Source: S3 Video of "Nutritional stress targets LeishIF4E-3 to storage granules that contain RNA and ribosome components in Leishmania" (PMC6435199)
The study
The authors deprive cultured Leishmania amazonensis promastigotes (the flagellated, extracellular form that lives in the sandfly gut) of purines, amino acids, glucose or all nutrients. They examine translation, the cap-binding protein LeishIF4E-3, and cell growth, viability, shape and motility.

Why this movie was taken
It is one of five motility movies, one per condition (complete medium, PBS, no purines, no amino acids, no glucose). This is the no-purine condition: mid-log wild-type promastigotes (4–6 x 10^6 cells/ml) were moved to DMEM without adenine or fetal calf serum, with the other supplements kept, for 24 h at 25°C, then filmed. Single panel, transmitted light (phase contrast according to the legend), 40x objective on an inverted microscope, monochrome camera. There is no fluorescent marker; grey levels or a slight tint do not report any molecule. 191 frames; frame interval, duration and scale are not given, and no clock or scale bar is visible in the first and last frames.

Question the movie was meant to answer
How, if at all, do promastigotes move after 24 h without purines?

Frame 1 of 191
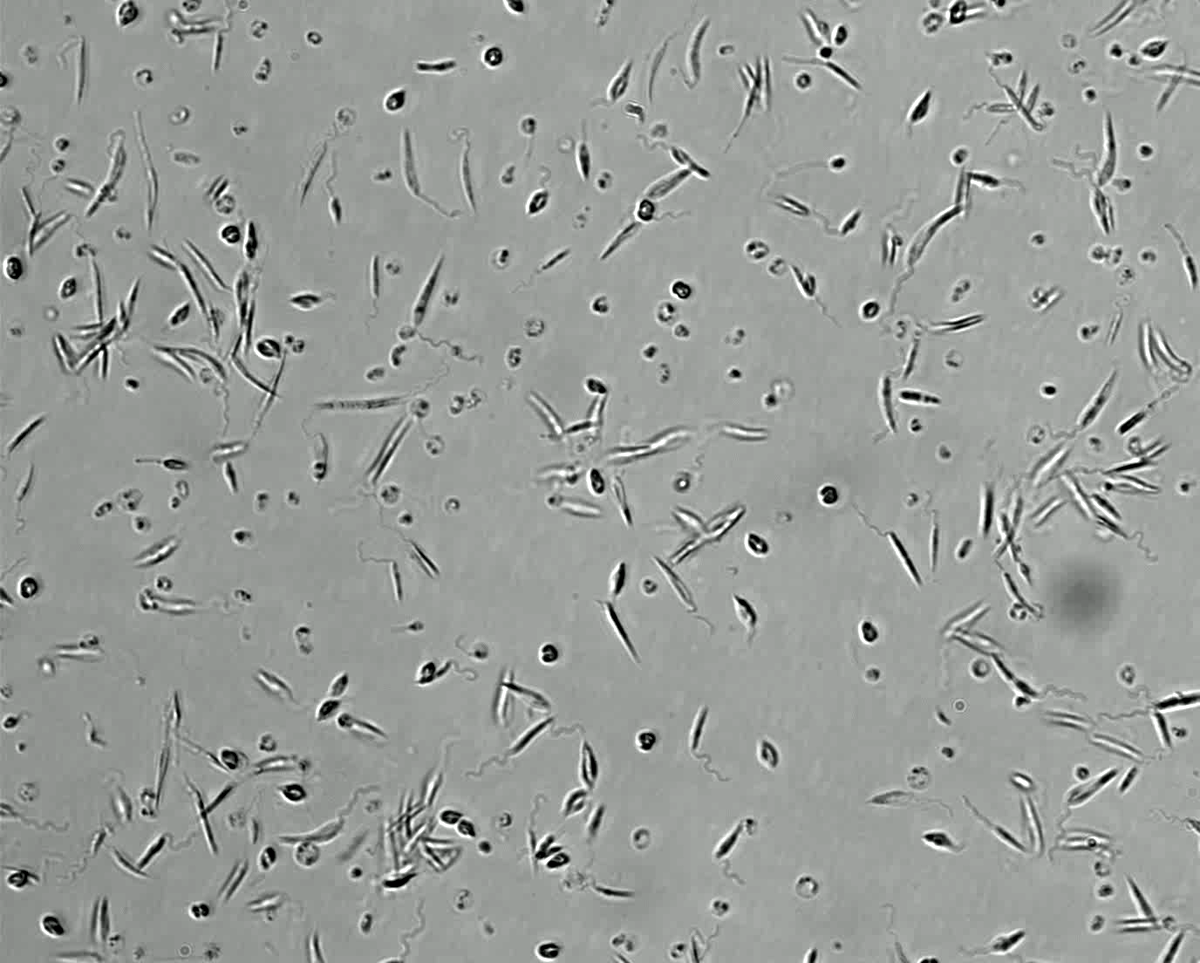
These are *Leishmania amazonensis* promastigotes, each normally a spindle-shaped cell held in form by a corset of microtubules under its membrane. A single flagellum emerges from the anterior pocket. Its dynein motors burn ATP to bend a 9+2 axoneme braced by a paraflagellar rod, and in trypanosomatids waves running from tip to base pull the cell forward flagellum first. Leishmania cannot make the purine ring and must salvage it through surface transporters, so removing purines threatens the supply of new ATP, GTP and nucleic acids. Glucose and amino acids remain as fuel, however, and existing adenine nucleotides can be recharged. In *L. donovani*, purine-starved cells stop dividing but survive for a long time, often becoming slender. The movie asks whether such cells still swim.

After 24 h, the population is mixed. Many cells keep a slender body, and several carry long, wavy flagella, so the swimming apparatus is still in place. Others are short and stout, or round and dark or granular; these may be stressed or dying, though some could be spindles seen end-on. Many cells gather in small clusters, some meeting at their ends like rosettes, which also occur in healthy cultures. The curved flagella suggest beating, but one frame cannot establish it.

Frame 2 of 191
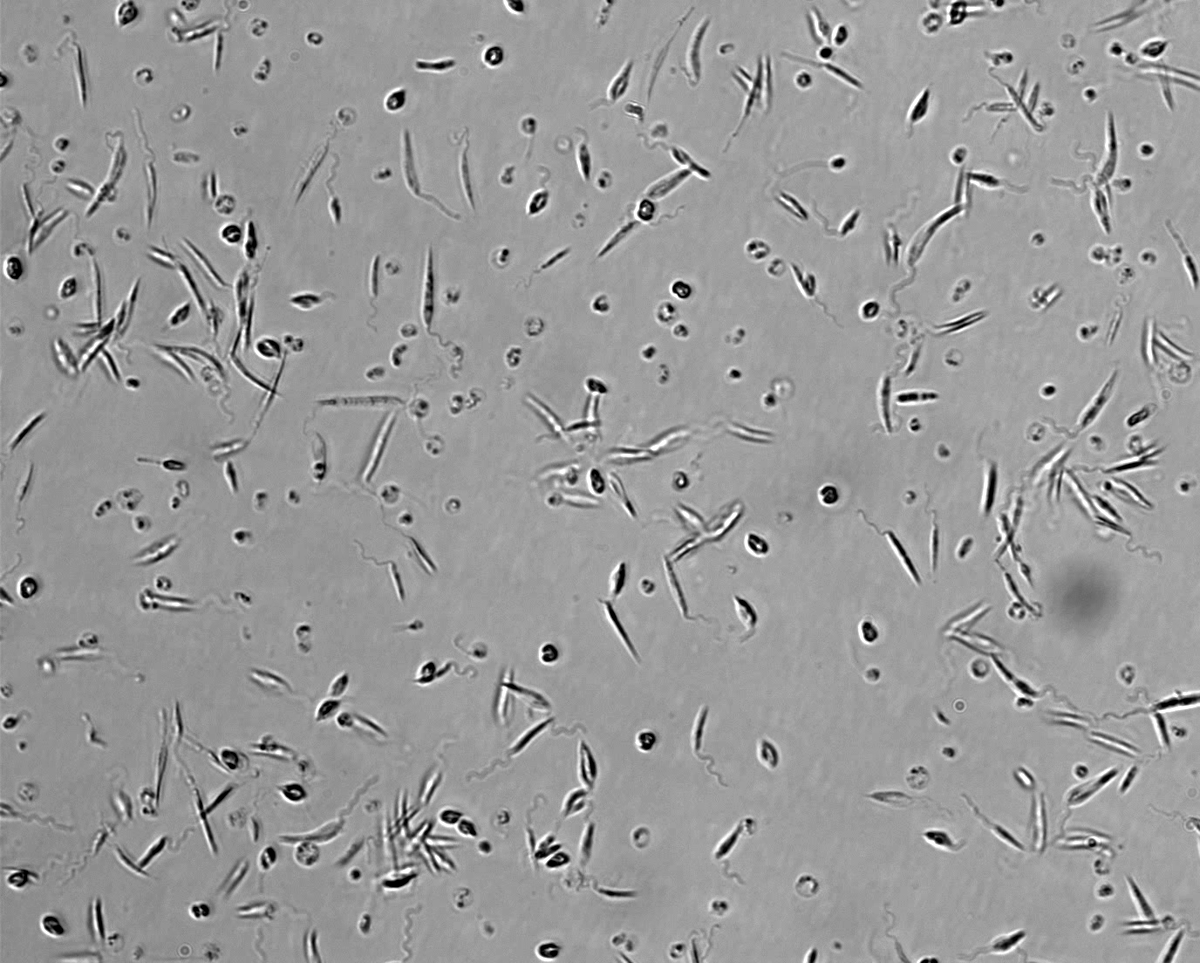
The flagella are working: after 24 h without purines, many cells still have enough ATP at the axoneme for dynein to bend it. Between these two frames, several flagella take on new wave shapes. One long slender cell swings from tilted to nearly upright while its flagellum bunches into tighter bends. Neighbouring round cells barely move, so neither drift nor Brownian jostling readily explains this; active beating fits best. This supports the idea that existing adenine nucleotides are being recharged from the remaining glucose and amino acids, though the movie does not measure ATP.

Most bodies stay where they were, and cells in clusters mainly shift their angles, probably because they are held by neighbours or the glass. A few do travel: a dark spindle beside the crowd near the blurred spot advances about a third of a body length, with a thin wavy flagellum ahead of it. Without a known frame interval, this pace cannot be called slow or fast. Tip-to-base and base-to-tip waves, which would separate forward swimming from reorientation, cannot be distinguished from two frames.

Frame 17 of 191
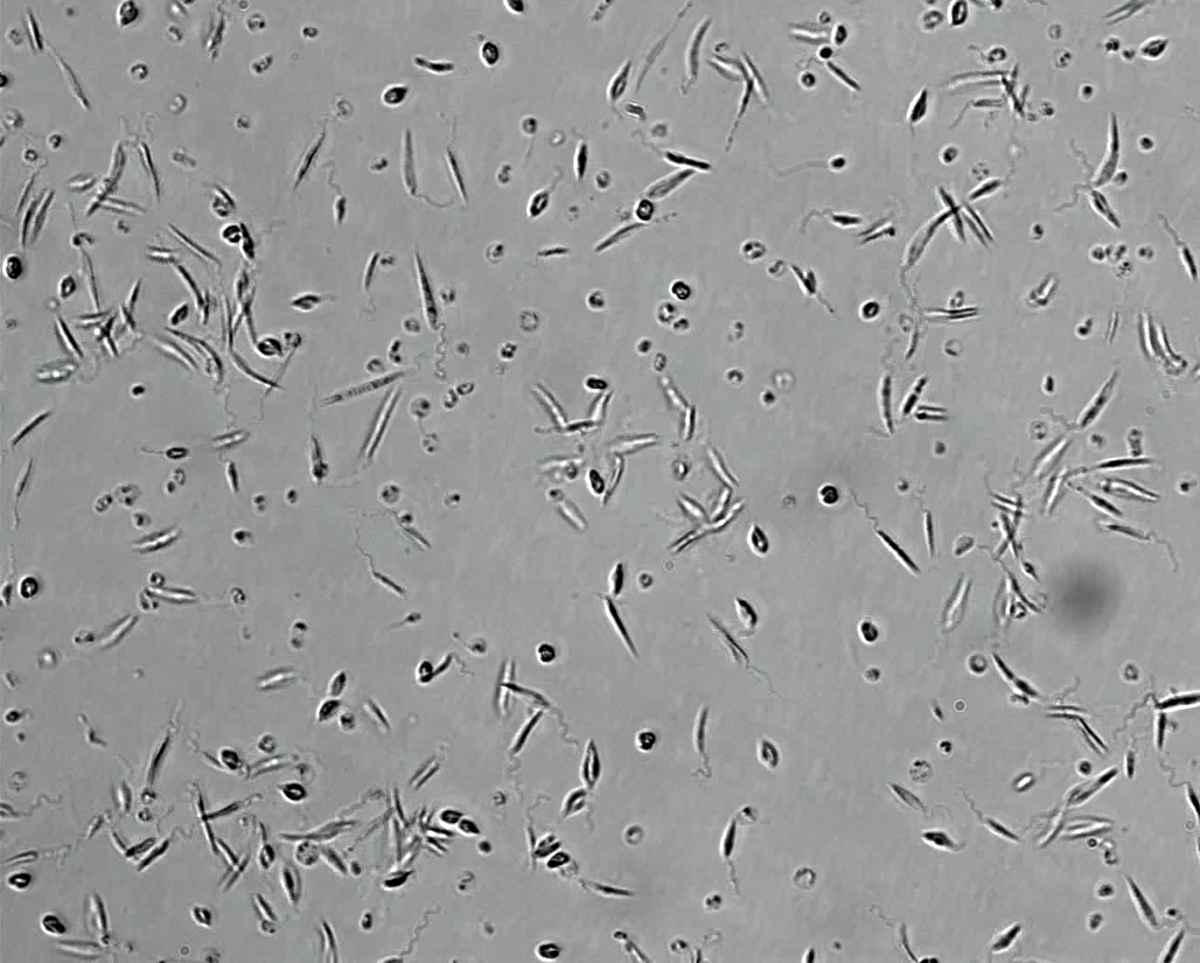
Purine-starved promastigotes can still swim, not just beat in place. The dark spindle beside the crowd near the blurred spot travels about five body lengths along a nearly straight path, at about a third of a body length per frame, and slows only while crossing the cells clustered around a long, curved cell. In the early steps a wavy flagellum leads its body. That polarity fits the symmetric tip-to-base beat known to drive forward swimming in Leishmania (PMC7595685), although wave direction is not resolved here. Round neighbours stay almost still, so flow cannot carry it.

It is not alone, and swimmers steer. A spindle near the stout cells at the lower edge sweeps beneath the lower cluster along a smooth arc of about six body lengths, also flagellum first. Another bends through about a quarter turn and enters the central group. Asymmetric beating or drag near the glass could curve such paths.

Many other flagellated cells beat or rock with little progress, probably restrained by neighbours or the glass. Motility is therefore uneven: starvation could contribute, but a mixed population and adhesion could also explain it.

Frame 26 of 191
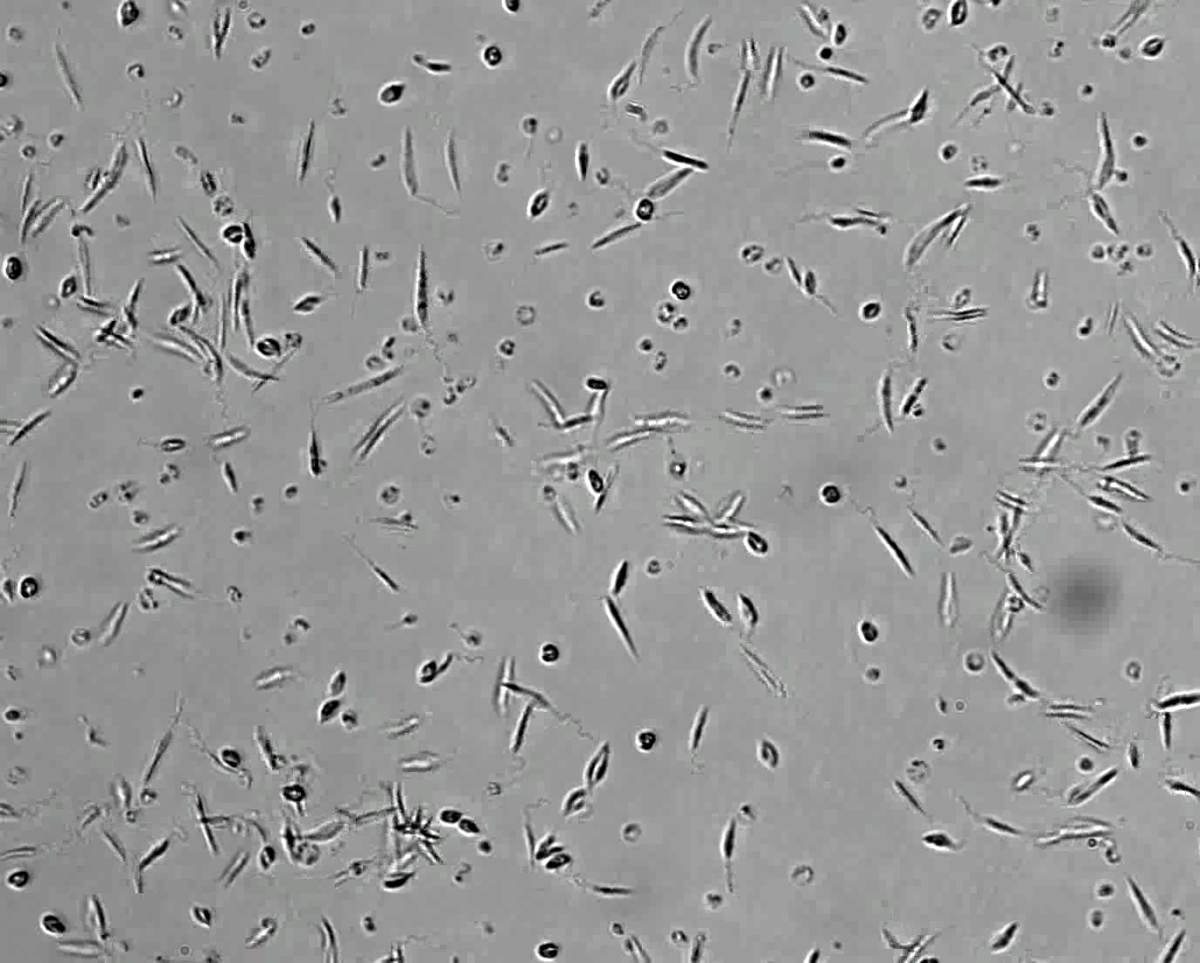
Purine-starved promastigotes swim through clusters and out the other side. The dark spindle that had slowed among the cells around the long, curved cell emerges beyond it, regains its earlier pace and holds it steadily, covering two to three body lengths along its own axis in this interval. The curved cell and its paired neighbours stay behind. Slowing confined to the crossing suggests drag or brief contact, not failing ATP supply.

The swimmer that arced into the central group likewise sweeps over the four-armed fan without carrying its arms away, probably at a slightly different depth, and comes out beside a stout oval cell, about four body lengths from where it began the interval. Overlap in a single frame therefore need not mean adhesion.

Cells in the central group rearrange into an end-to-end chain and a fan, while those in a lower cluster draw into a tighter star. Flagellar pushing, collisions and weak adhesion could together explain this reshuffling. Elsewhere, a slender cell reshapes its long flagellum while its body barely shifts, so an active axoneme does not guarantee travel. Many pale cells show paired edges around a bright centre, as a single cell does when out of focus, so paired outlines should not be read as division.

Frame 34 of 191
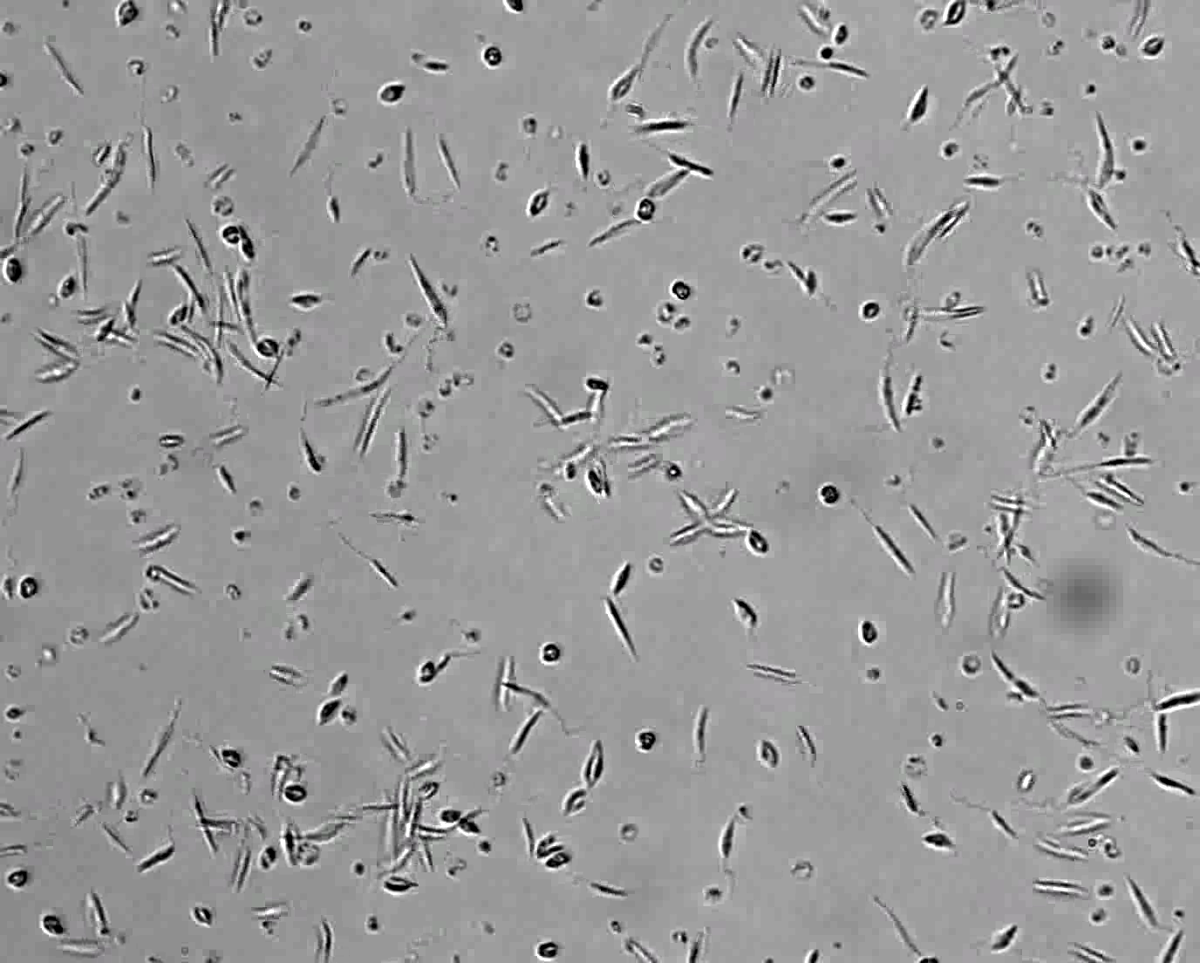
Purine-starved promastigotes brush past successive neighbours without being caught. The stout swimmer that crossed the fan reaches the oval cell, slides along it, crosses a slender flagellated cell and moves on, ending three to four body lengths from where it began at a fairly steady pace. The oval cell stays in place, so flow is an unlikely cause. The slender cell also stays behind but turns from oblique to nearly horizontal, either rotated by the encounter or by its own beat. A less slender shape therefore does not by itself mean lost motility. The spindle that left the curved cell keeps going too, adding about three body lengths.

The four arms of the fan swing into a cross yet keep meeting at one point, consistent with end adhesion that acts as a hinge. The lower star loosens as two neighbours close in, so its earlier tightening was temporary. Other cells, including a V-shaped pair, hardly move; starvation, adhesion or pre-existing differences could explain that.

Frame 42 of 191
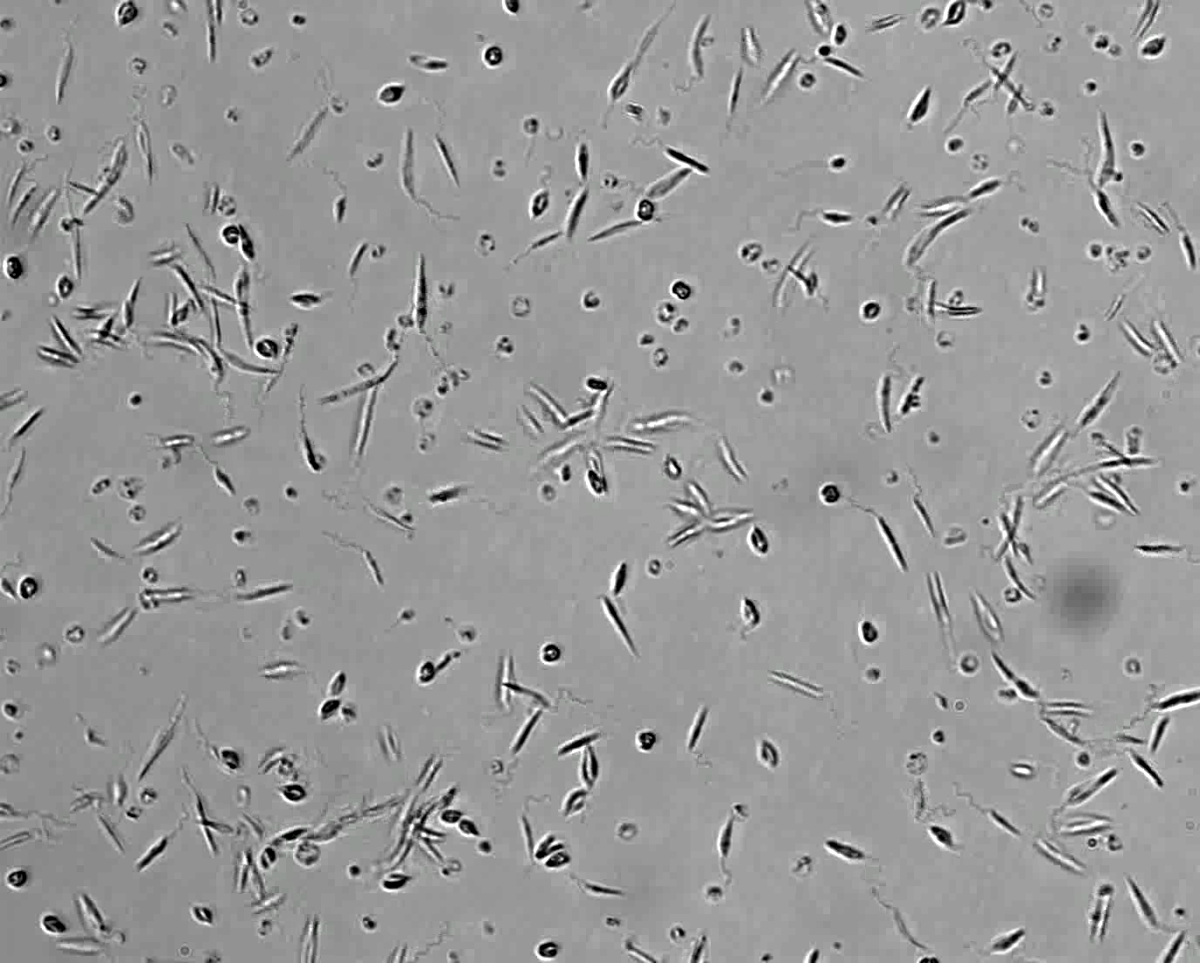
Purine-starved promastigotes meet, cross and separate without losing their drive. Between the central chain and the lower cluster, two spindles converge on resident cells and cross them. Two cells then leave in nearly opposite directions at full pace. The one heading down and away carries a thin flagellum ahead of its body, again showing flagellum-first travel; the other's flagellum is too faint to judge. The crossing hides which cell took which path, so they may have passed through or rebounded.

A dark cell leaves the lower star, covers two to three body lengths at a fairly steady pace, and reaches a rounded pair that hardly shifts, overlapping one of its cells. It enters one contact soon after leaving another, so collisions could keep remaking clusters. The star's remaining arms swing from radial toward parallel.

Meanwhile, the slender cell beside the crossing reshapes its flagellum but stays nearly in place, and the four-armed fan holds together. Its neighbours' travel shows that the medium permits swimming, so local attachment or cell-to-cell differences probably explain the contrast.

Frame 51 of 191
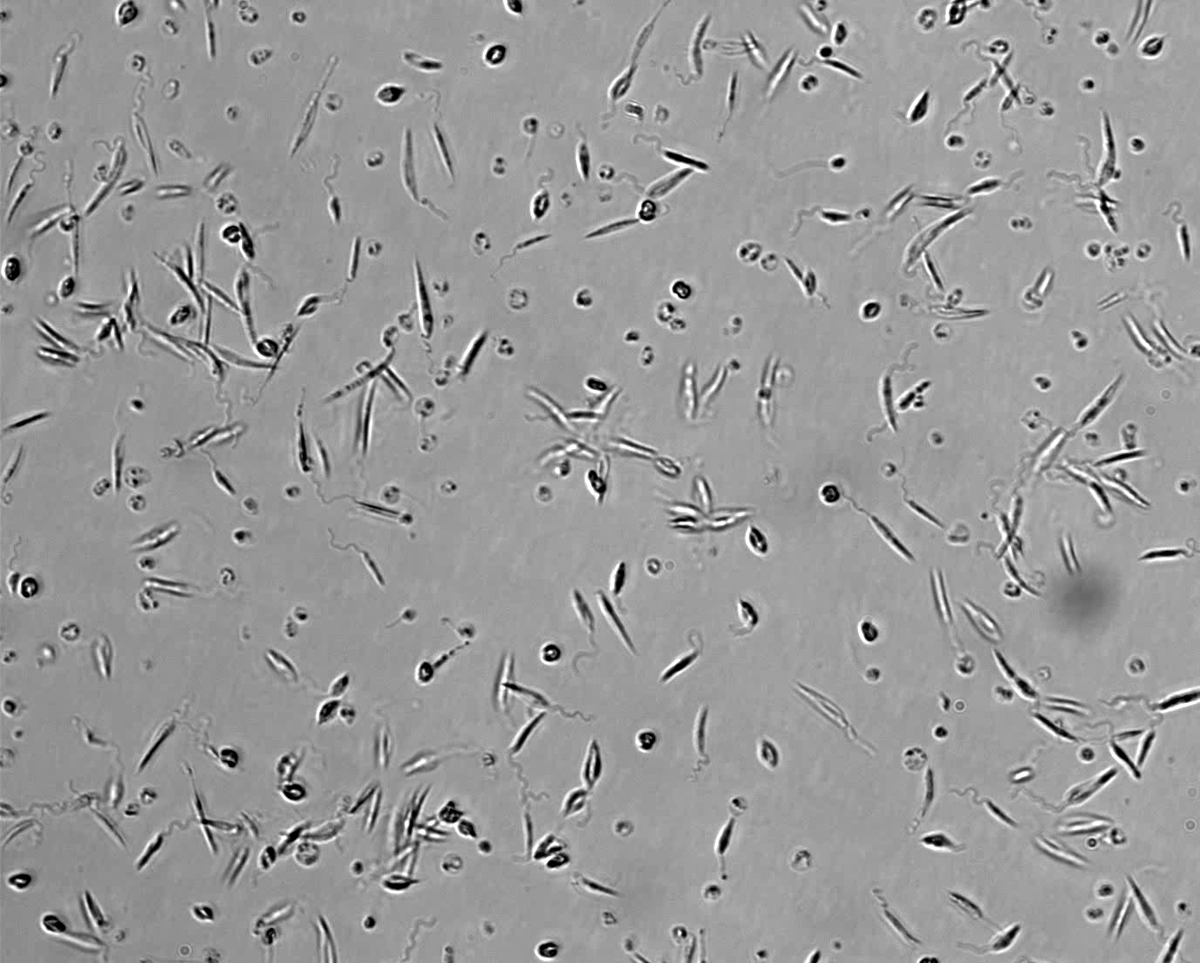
Purine-starved promastigotes steer as well as swim. The dark spindle that left the crossing toward the central group travels about four body lengths along a smooth arc below that group, swinging from nearly horizontal to nearly upright before coming alongside a cell in a loose pair. By the end, its wavy flagellum extends ahead of its body. It keeps moving at nearly half a body length per frame for most of the way, without a visible stop, which suggests continued forward-driving waves. A slightly asymmetric beat or drag near the glass could bend the path, and base-to-tip waves, which reorient trypanosomatids in other studies, are not needed to explain it.

The spindle that had reached the rounded pair slides off it and swims nearly straight for about two to three body lengths, its flagellum curling ahead. The pair barely moves, supporting self-propulsion and a weak or merely passing contact. The crowded lower chain also breaks into shorter groups, whereas the lower star persists. Several long flagella beside these travellers still change shape without carrying their bodies far, so output remains uneven among neighbours in the same starved medium.

